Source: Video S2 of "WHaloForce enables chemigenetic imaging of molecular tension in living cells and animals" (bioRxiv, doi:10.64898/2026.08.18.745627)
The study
The authors build a sensor in which a tryptophan quenches a bound dye; pulling on the sensor is designed to relieve quenching and lengthen the dye's fluorescence lifetime. They insert it into force-bearing proteins and image lifetime in cells and animals.

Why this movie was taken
To examine the sensor in a spontaneously contracting cell. One human iPSC-derived cardiomyocyte expresses Vin-WF (sensor inside vinculin, a focal adhesion protein), labelled with JFX554; no drug. The paper calls the specialised adhesions of these cells costameres. Colour is mean lifetime (2.3 ns blue to 3.3 ns red; longer is meant to indicate more sensors unquenched). Left: raw lifetime in real time, with clock (0 to 33.8 s) and beat number. Right: average of 39 beat cycles, brightest 25% of pixels only, with phase and cycle time (0.86 s per cycle). Bottom: contraction signal (cyan; frame-to-frame motion) and lifetime (magenta, ± SEM) over one averaged cycle; the vertical line marks current phase. Acquisition about 6 frames/s. Scale bar 5 µm.

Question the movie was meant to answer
Does vinculin sensor lifetime at the adhesions change during the beating cycle, and if so, how?

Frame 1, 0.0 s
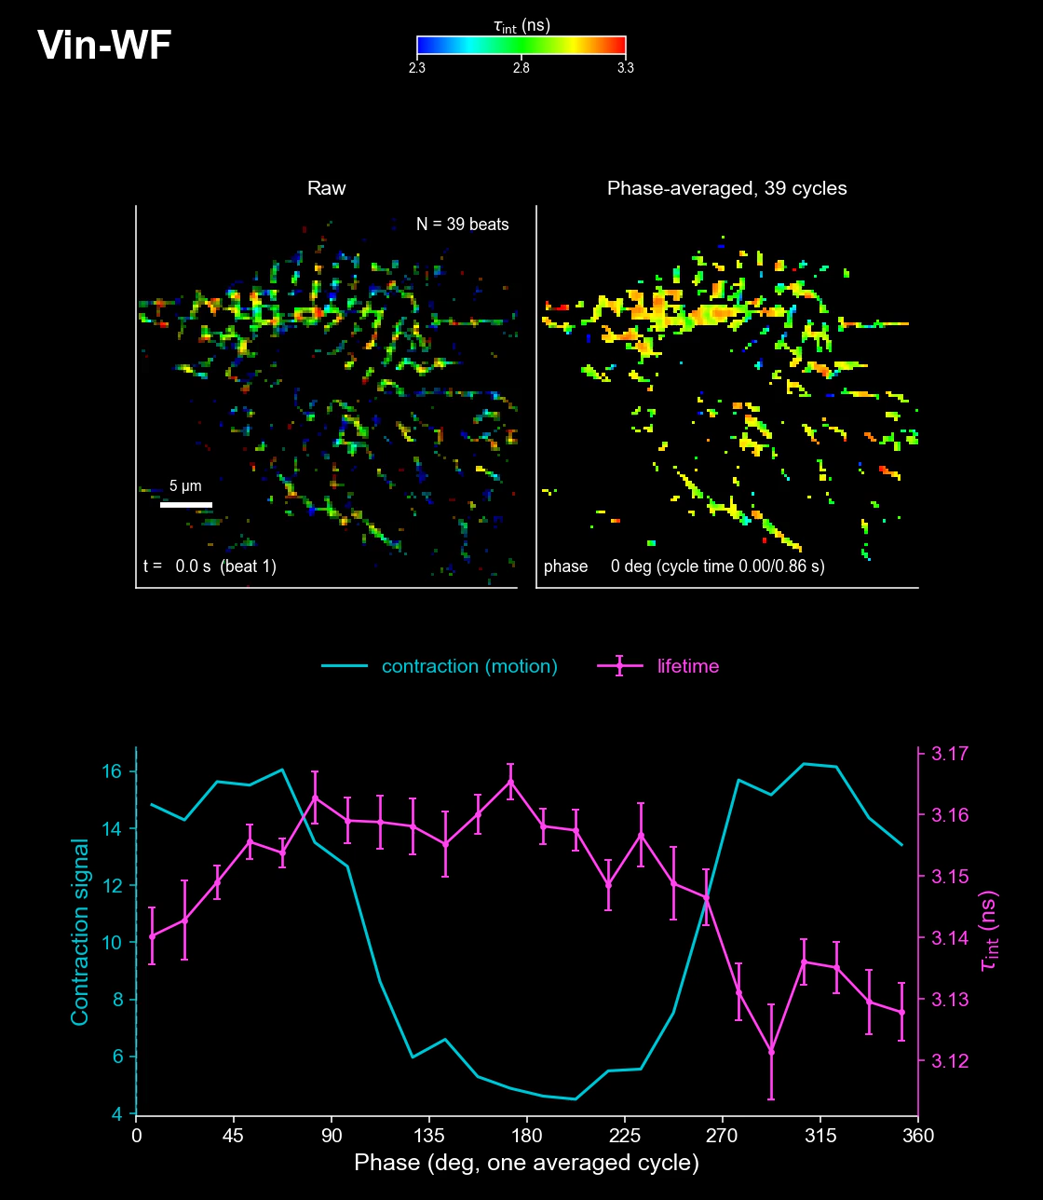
Vinculin in this cardiomyocyte sits at integrin adhesions, where it is known to bind talin and actin and so couple the contractile machinery to the substrate. In heart muscle, costameres tie the Z-discs of peripheral myofibrils to the membrane, so each calcium-triggered contraction should pull on them, on top of any resting tension. Here Vin-WF marks many short bars, ladder-like in places, and longer streaks toward the cell edges, consistent with costameres alongside focal-adhesion-like plaques. If load pulls the tryptophan away from the dye, lifetime should lengthen; the experiment asks whether that happens with each beat.

At this first moment, neighbouring adhesions span short to long lifetimes, but single-frame pixels are too noisy to rank their tension. The averaged cycle starts within its moving half, with lifetime near 3.14 ns, climbing from a minimum of about 3.12 ns. The summary curve, already drawn in full, shows lifetime highest (about 3.16 ns) while the cell is nearly still and lowest during motion. Vinculin thus appears to change by only about 0.04 ns per beat. Because motion reports speed during both shortening and relengthening, the still interval could be rest or held contraction, so higher resting tension cannot yet be concluded.

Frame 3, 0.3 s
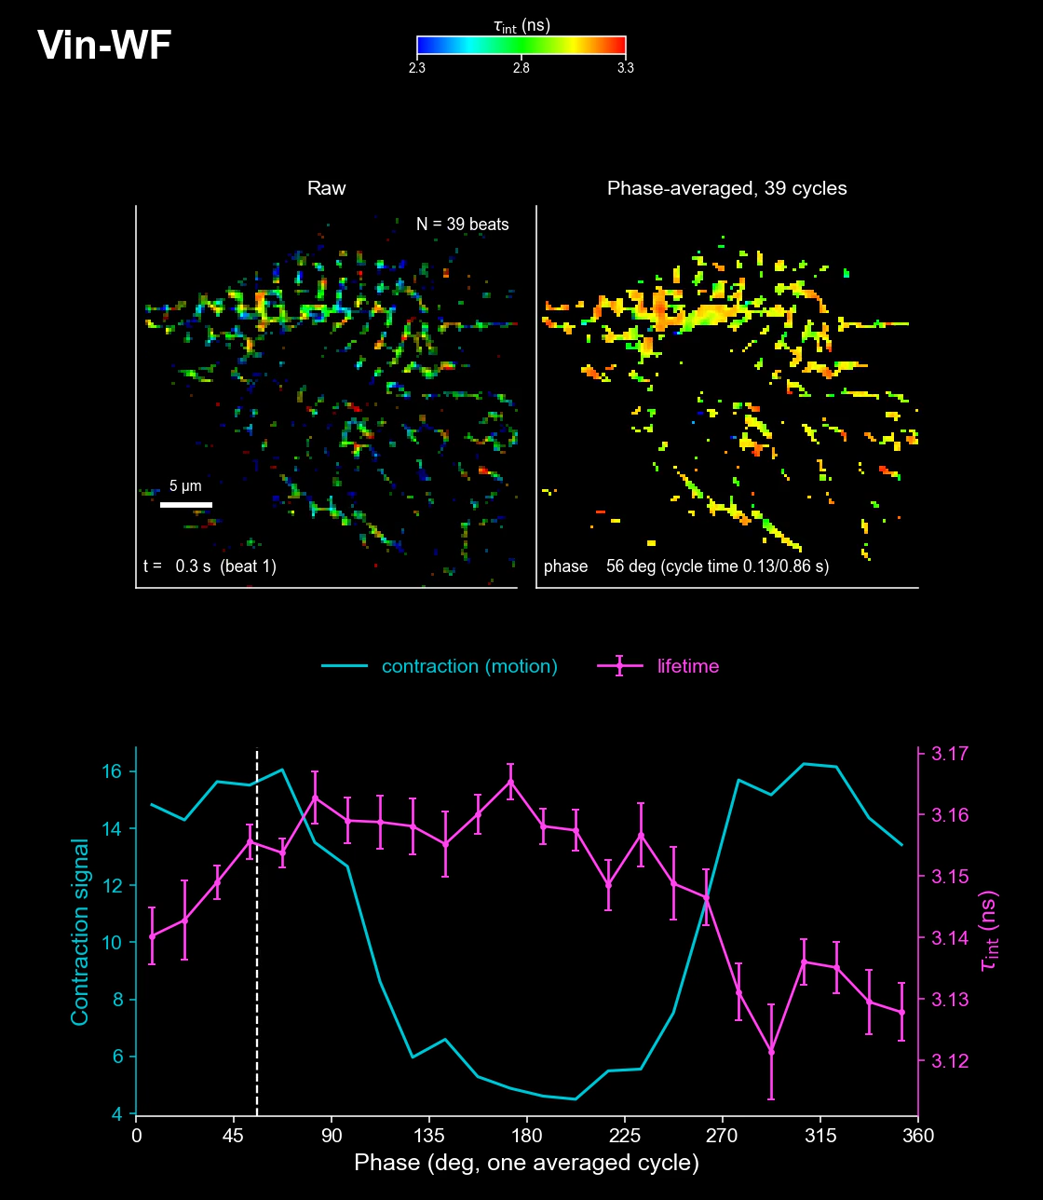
Vinculin's averaged lifetime lengthens while the replayed cardiomyocyte is still moving fast, from about 3.14 ns at the start of the cycle to about 3.155 ns by 56°. In the averaged map, adhesions on the right side and at the left tip lengthen most, while the upper-left ladder barely changes. If the sensor reports load, more vinculin molecules are becoming tensed before motion subsides. Motion stays high (about 14 to 16), so lifetime does not simply mirror speed.

In the live view, the adhesions move together away from the tapered left end, by about 0.8 µm on the right, roughly 0.5 µm at the tip and ladder, and only 0.2 µm in the lower streak. This uneven displacement argues against stage drift. Because the long still phase of the curve follows, it is probably the last part of relengthening, although one step cannot fix the resting position. The live cell starts its beat with the replay but can differ from it by about one sampling interval (0.17 s), so the return matches the lifetime rise only loosely. Adhesions sliding through a fixed measuring region could also mix in background and alter lifetime without a change in tension.

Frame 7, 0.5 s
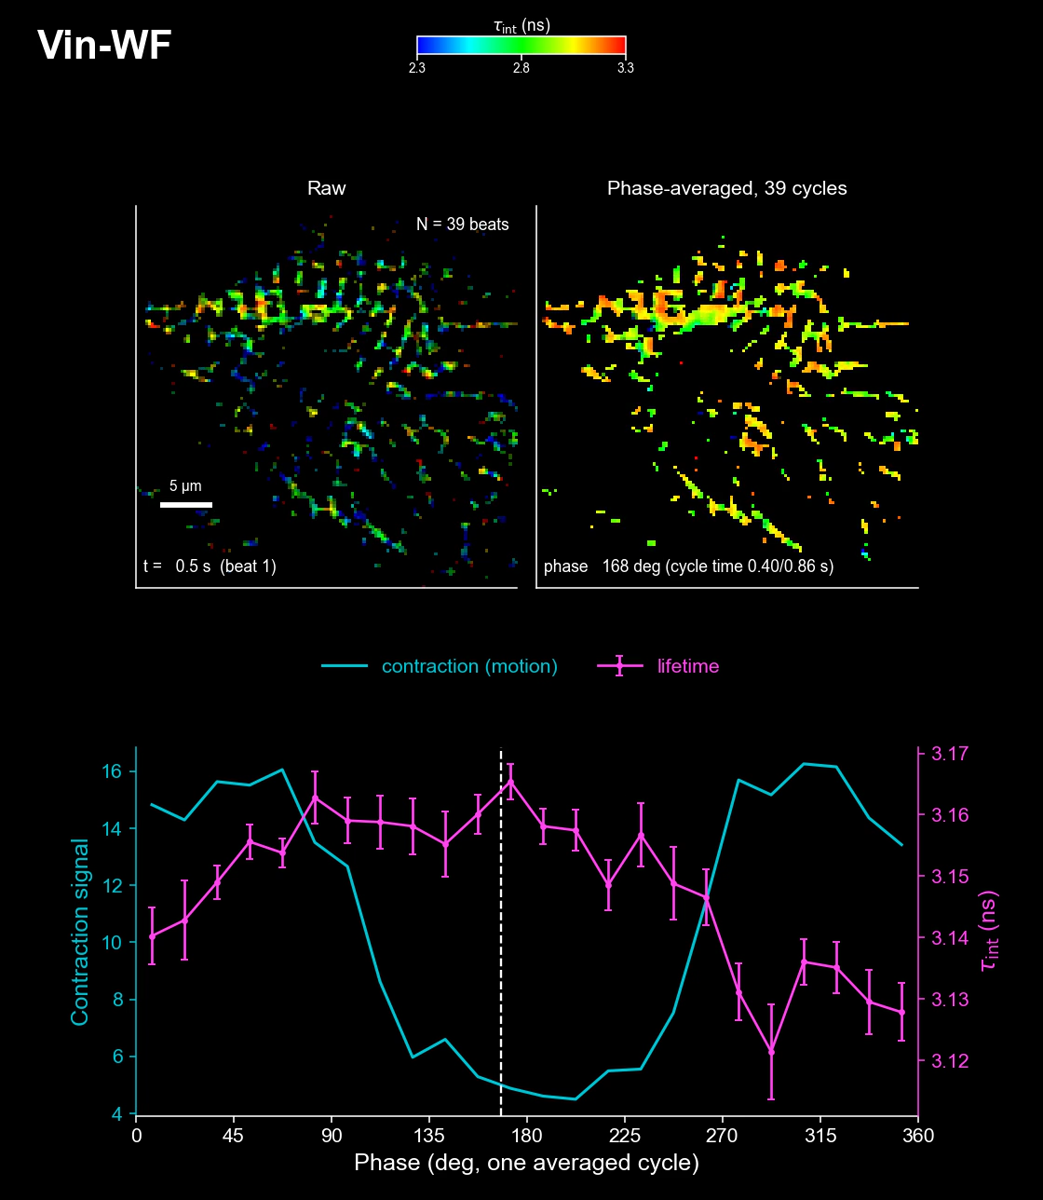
Vinculin now holds its longer-lifetime state as the cardiomyocyte goes quiet. In the averaged cycle, lifetime reaches about 3.16 ns by 84°, then stays between roughly 3.155 and 3.165 ns through 168° while motion falls threefold, from about 15.5 to 5. Most of the lengthening therefore came before the cell stilled. If the sensor reports load, adhesions keep a steady tension through this pause rather than feeling a brief tug.

The pause is probably diastole: motion has one long active stretch with two humps, as expected for shortening followed by relengthening. Vinculin would then be slightly more loaded at rest, perhaps from tonic actomyosin pull or recoil of stretched attachments. With frames 0.17 s apart (about 70° of a beat), the timing is blurred, so a held contraction remains possible.

The same adhesions persist in the live view, so turnover is an unlikely cause. Their averaged changes are patchy, without a uniform cell-wide shift.

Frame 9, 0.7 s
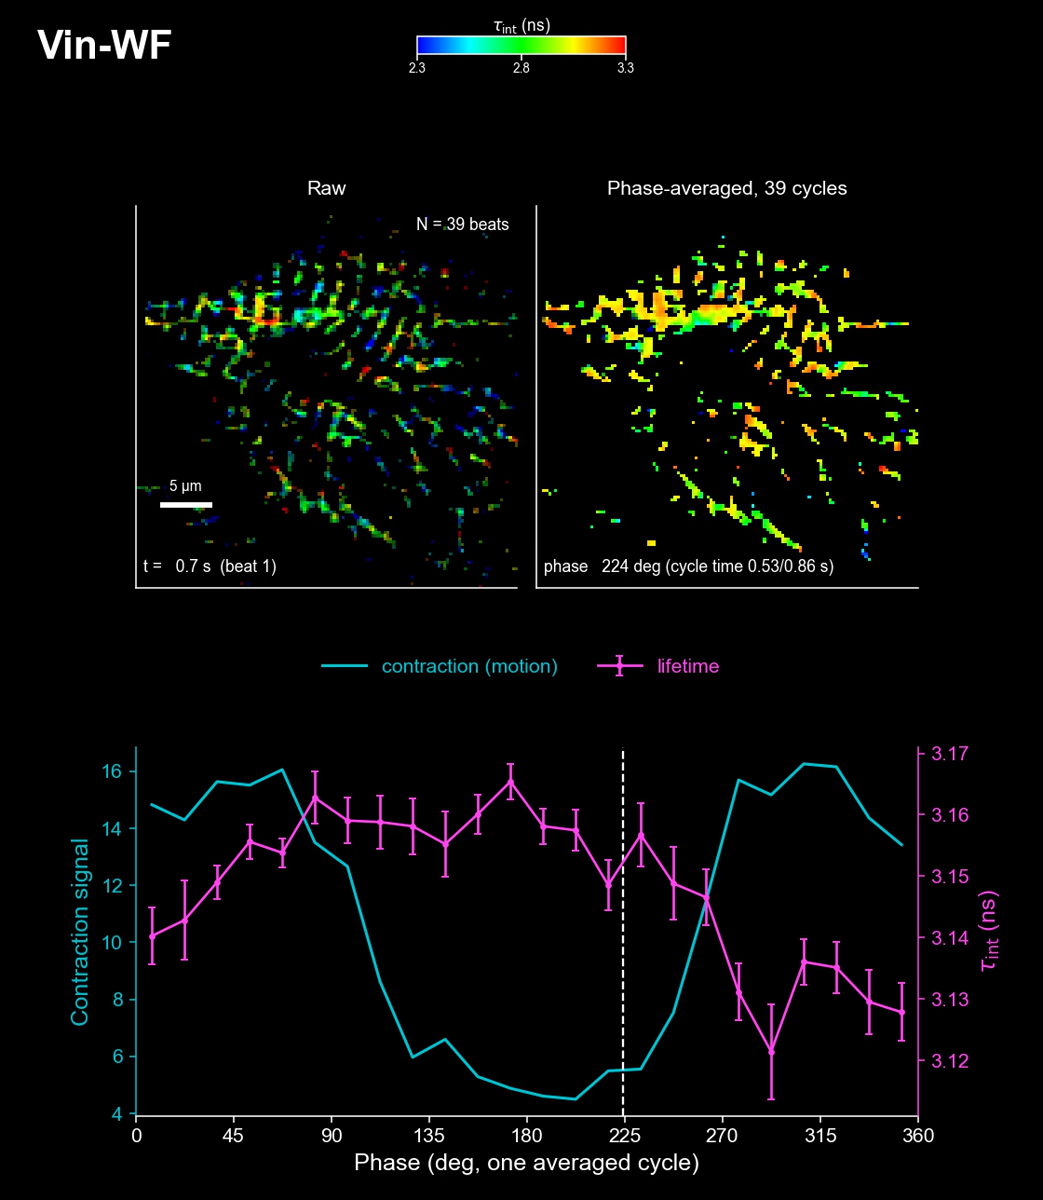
Vinculin's lifetime begins to slip while the averaged cell is still quiet, weakening my earlier reading of steady tension through the pause. It peaks near 3.165 ns at about 172°, then falls to about 3.148 ns at 217°, as motion stays between 4.5 and 5.5. The averaged map agrees: many long-lifetime adhesions in the upper right and centre of the cell shorten modestly. The next point rebounds to about 3.157 ns, so only a small decline is supported.

The live cardiomyocyte has already begun its next movement. The central cluster jumps about 1.3 µm and the lower streak about 1 µm toward the tapered left end, while the right-hand bars move about 0.6 µm and the tip about 0.3 µm. They leave the position they had held through the pause, opposite to the earlier inward return, so this is probably shortening starting from rest.

If the sensor reports load, some vinculin may unload before the motion curve rises, as with early crossbridge force. The live pull arriving by 224° makes temporal blur from the contraction the simpler reason for this lead.

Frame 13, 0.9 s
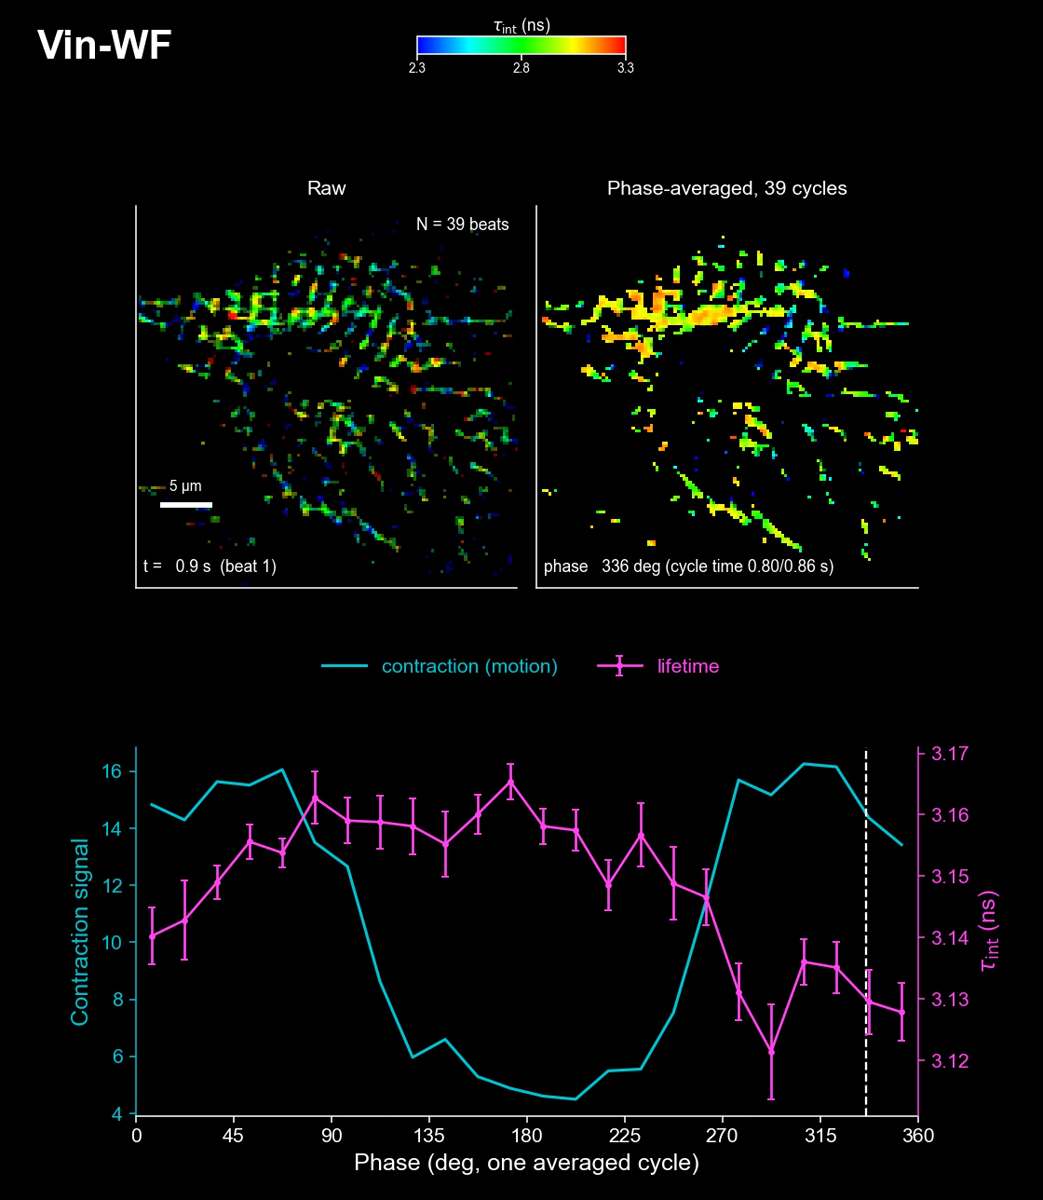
Vinculin enters its short-lifetime state as the averaged cardiomyocyte starts moving again. Between 235° and 280°, motion rises from about 5.5 to 15.7 while lifetime falls from about 3.157 to 3.131 ns, confirming the decline that was only tentative earlier. Lifetime then stays near 3.13 ns to the end of the cycle; the dip to 3.12 ns has the widest error, so a separate trough is uncertain.

In the live view, the pull toward the tapered left end is near its full extent: the central cluster and right-hand bars now sit about 1.2 µm from rest, the lower streak about 0.8 µm, and the tip and upper-left ladder about 0.6 µm. The short-lifetime state thus falls during contraction. Shortening could relieve stretch on some costameric vinculin, with relengthening restoring it.

The response is regional, which argues against a uniform dye change. Right-hand averaged adhesions, which slide far, shift to shorter lifetimes; the ladder, which slides half as far, hardly changes, and small upper-central patches lengthen. This may be redistributed load. However, the averaged map measures the same fixed region throughout, so adhesions sliding out of it would give the same pattern.

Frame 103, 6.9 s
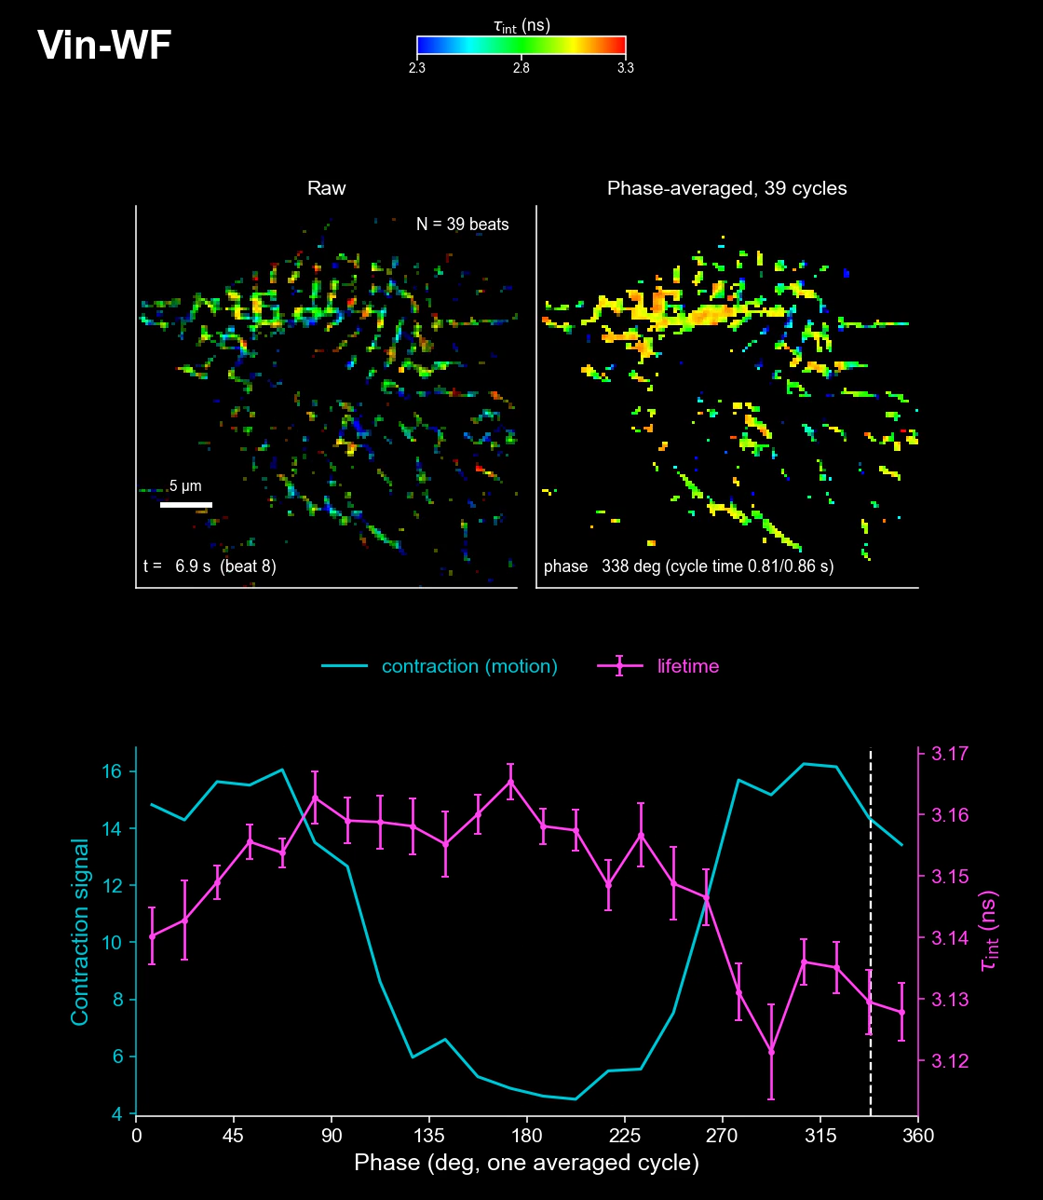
The cardiomyocyte keeps a steady rhythm on a stable adhesion scaffold: its beat count rises from 1 to 8 in 6.0 s, about one beat per 0.86 s, and the same ladder-like bars, central cluster and lower streak persist. Seven beats have not visibly remodelled the vinculin adhesions, so turnover of whole adhesions cannot explain a lifetime change within each cycle, although individual vinculin molecules may still exchange.

Within beat 8, adhesions stay nearly still from 6.3 to 6.6 s. By 6.8 s the central cluster and the right-hand bars and streak have shifted about 1.3 µm toward the tapered left end, the lower streak about 1 µm, and the tip and upper-left ladder about 0.5 µm; by 6.9 s they are partly back. A brief excursion from a held position is what contraction from diastole should look like, with the pull spread unevenly across the cell.

The averaged map at 338° matches the previous one because it replays the same 39-beat average, so it does not independently confirm vinculin's short-lifetime state. Single-beat lifetimes remain too noisy to test a 0.04 ns change.

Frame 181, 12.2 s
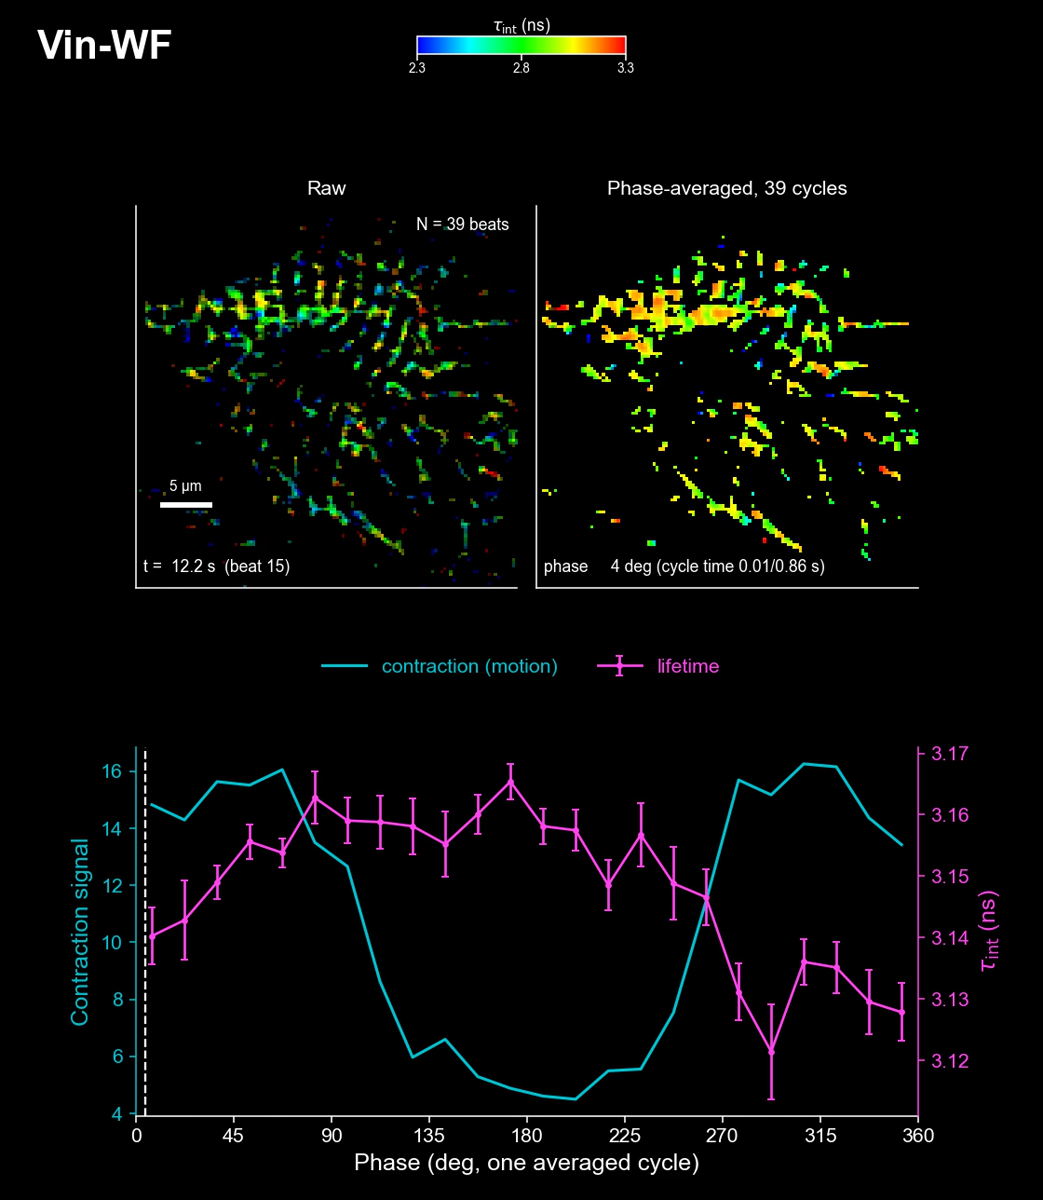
The cardiomyocyte repeats one stereotyped movement on an unchanged vinculin scaffold. By beat 15 the rhythm still fits 0.86 s per beat, and the same ladder-like bars, central cluster and lower streak return to nearly the same places.

In beat 14, adhesions hold still from 11.3 to 11.7 s. The central cluster then jumps about 1.4 µm toward the tapered end by 11.8 s, stays displaced at 12.0 s and is back by 12.2 s. A brief excursion from a longer-held position supports the pause being diastole.

The averaged replay restarts as beat 15 begins, so it runs roughly in step with the live cell. The displaced state then falls largely within vinculin's short-lifetime phase (about 3.12 to 3.14 ns), suggesting less tension during contraction. A micrometre-scale slide means these adhesions or their substrate yield, perhaps shedding load. But the slide also carries adhesions off the fixed region in which averaged lifetime is measured, which could bias it.

